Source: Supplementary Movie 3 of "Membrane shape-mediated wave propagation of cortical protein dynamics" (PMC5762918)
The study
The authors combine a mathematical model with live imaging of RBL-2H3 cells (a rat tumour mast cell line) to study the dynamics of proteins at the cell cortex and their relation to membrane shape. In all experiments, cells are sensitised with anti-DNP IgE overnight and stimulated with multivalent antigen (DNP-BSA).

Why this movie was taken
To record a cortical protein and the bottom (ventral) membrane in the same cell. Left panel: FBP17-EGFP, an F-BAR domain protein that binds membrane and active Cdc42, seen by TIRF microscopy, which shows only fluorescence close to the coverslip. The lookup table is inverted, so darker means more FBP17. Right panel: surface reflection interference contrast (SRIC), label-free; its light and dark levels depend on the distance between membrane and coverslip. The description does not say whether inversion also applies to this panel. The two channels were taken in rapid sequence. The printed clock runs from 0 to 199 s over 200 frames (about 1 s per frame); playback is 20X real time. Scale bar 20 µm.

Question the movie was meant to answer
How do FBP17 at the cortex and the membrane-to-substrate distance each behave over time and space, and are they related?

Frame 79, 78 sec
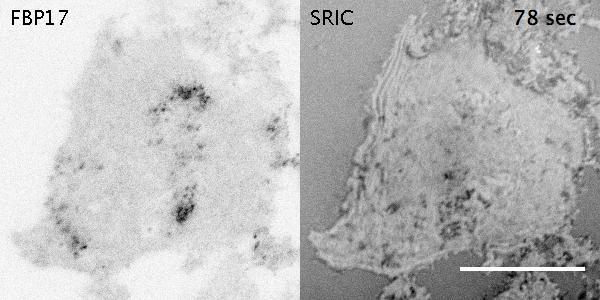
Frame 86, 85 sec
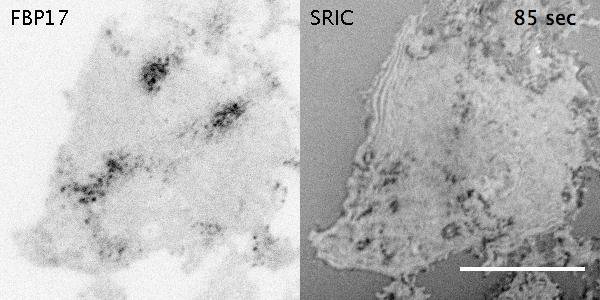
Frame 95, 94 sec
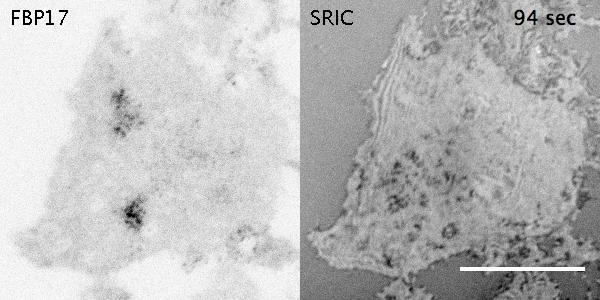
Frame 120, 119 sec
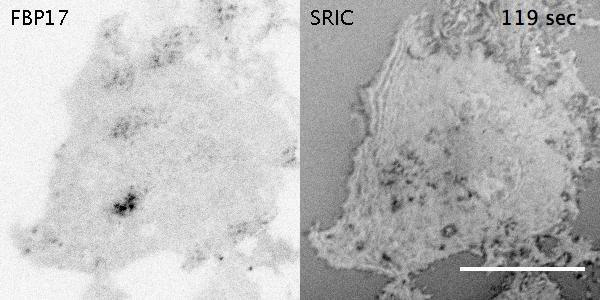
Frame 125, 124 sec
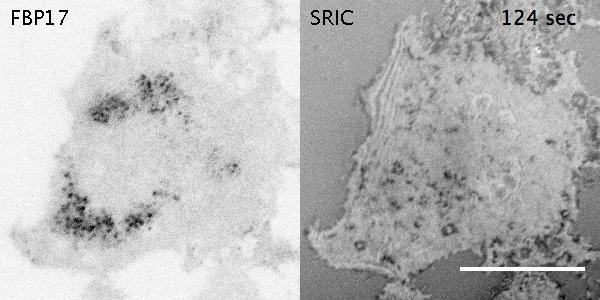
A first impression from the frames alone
Dense FBP17 fronts cross the right cortex with almost no visible change in membrane height. Seen: the dense right patch at 85-90 s and the band reaching the right edge by 115 s leave SRIC almost unchanged before, during and after passage. Comparably dense patches in lower and left cortex leave crowded dark spots. Fronts still form, travel and die on the right. Inference: a large SRIC-detectable height change is not required for an FBP17 front to advance, or else curvature on the right is too small or at too insensitive a height for SRIC. This matters for any model in which membrane shape carries the wave, because one cell contains both coupled and apparently uncoupled cortex.

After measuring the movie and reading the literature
FBP17 waves cross a quiet membrane zone
In one mast cell, waves of the membrane-binding protein FBP17 cross the right side with ordinary speed and timing although the optical height signal there changes far less than elsewhere; whether the membrane truly lifts less, or the method misses it, is untested.

What cannot be tested comes first: this is one cell, no other movie opened has SRIC, and neither height nor adhesion was calibrated or imaged. The cause is therefore open.

What is seen is firm. FBP17 fronts cross the right cortex while SRIC changes little. Right tiles darkened after FBP17 in 17 of 64 tile-windows, against 43 of 49 upper-left, 79 of 88 lower-left and 45 of 60 lower-right. For the named fronts, 1 of 8 right tiles darkened at 78-95 s and 5 of 14 at 95-120 s, while lower-left gave 12 of 12 both times. The first front is almost silent; the second is not. At matched high FBP17 the right response is about -2.6 grey levels against -12 to -14. Kymographs show the same by eye.

The fronts themselves are ordinary in duration (3.9 s), speed (about 1.1 um/s) and interval (28 s). Right pixels without a net response carry no less FBP17 (61.6) than darkening ones (52.5), so fronts do not skirt the quiet spots.

Several results narrow the claim. FBP17 is weaker on the right overall. Darkening there is patchy but reproducible in about 20% of pixels, and becomes commoner in later waves even as FBP17 declines. Other regions have flat pixels too. 'Uncoupled cortex' is too strong; 'weakly and unevenly responding' fits.

Why is untested. The right is the brightest cortex; if SRIC is inverted, as is likely, it lies near an interference minimum where sensitivity falls. A nominal inversion leaves a gap, 1.2-1.7 nm against 5.7-10.6 nm, and equally bright central cortex responds about twice as strongly. Darker right blocks respond least, which speaks against simple loss of sensitivity, and also against tight contact at the brightest spots. I lean to a truly smaller lift, at about even odds.

The paper reports coupling from kymographs and single locations. Its Supplementary Fig. 14 shows a small hole without height change that FBP17 avoids, the nearest known result and opposite in sign. What is left as new is that, in this cell, FBP17 fronts do cross a wider zone of weak height signal; I found no such report in open papers. It does not refute curvature feedback, since SRIC cannot resolve fine curvature. It suggests only that visible lift size did not set front speed or timing here.

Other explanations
1. Equal true lift, hidden by low SRIC sensitivity (about 30%). For: right is brightest overall and lowest in raw/background. Against: gap survives rough inversion and brightness matching; darker right blocks respond least. Not excluded.
2. FBP17 waves there need no membrane deformation at all (about 10%). For: 166 of 301 right pixels, chosen on odd waves, show -0.6 grey level on even waves. Against: patchy reproducible darkening; SRIC cannot see fine curvature, as the authors say.
3. Opposite-sign movements cancel (about 5%). For: 76 of 464 right pixels brighten on average. Against: brightening in both halves is 4%, equal to null 5%.
4. Weaker fronts. FBP17 is weaker on the right overall, but matching removes this and quiet pixels have no less FBP17 than darkening ones. Rejected as the sole cause.
5. Defocus, noise or misalignment (under 5%): texture and noise normal.

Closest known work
Nearest: PMC5762918 (source, opened), Supplementary Fig. 14: same cells and signals, but FBP17 is absent where height does not change. New here: in one cell FBP17 fronts do cross a wider zone of weak height signal.
PMC7649350 (opened in passages): same lab; treats FBP17 waves as curvature-coupled and ties protein phase to curvature; no regional difference in the passages read.
PMC11378572 (opened in passages): active Cdc42 and a constitutively active formin can wave independently of actin waves in mast cells; uncoupling from actin, not height.
PMC3206032 (opened in passages): interference reflection shows membrane approaching the glass after slow integrin/actin waves in U2OS cells.
PMC7140849 (opened in passages): theory of basal curvature-actin waves and adhesion.
PMC12864879, PMC8479871, PMC11079865: abstracts only; curvature seeds FBP17/N-WASP clusters, or guides PIP3 waves.
Six searches of open papers found no such report; paywalled papers were not reachable.

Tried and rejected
Full uncoupling on the right: rejected, 17 of 64 tile-windows darken and the map is reproducible. Constant weakness: not so, late windows respond more. Sign cancellation: no excess over null. Weak or slow fronts as sole cause: rejected. Defocus, noise, saturation, duplicates: no support. Brightness-only explanation: not sufficient in rough tests, not excluded. Odd/even map correlation is a poor test in lower-right, where the null is wide. Front speed in the 8-20 s window is unreliable (25 px/s on the right, near nucleation) and not used. Replication: no SRIC in movies opened.

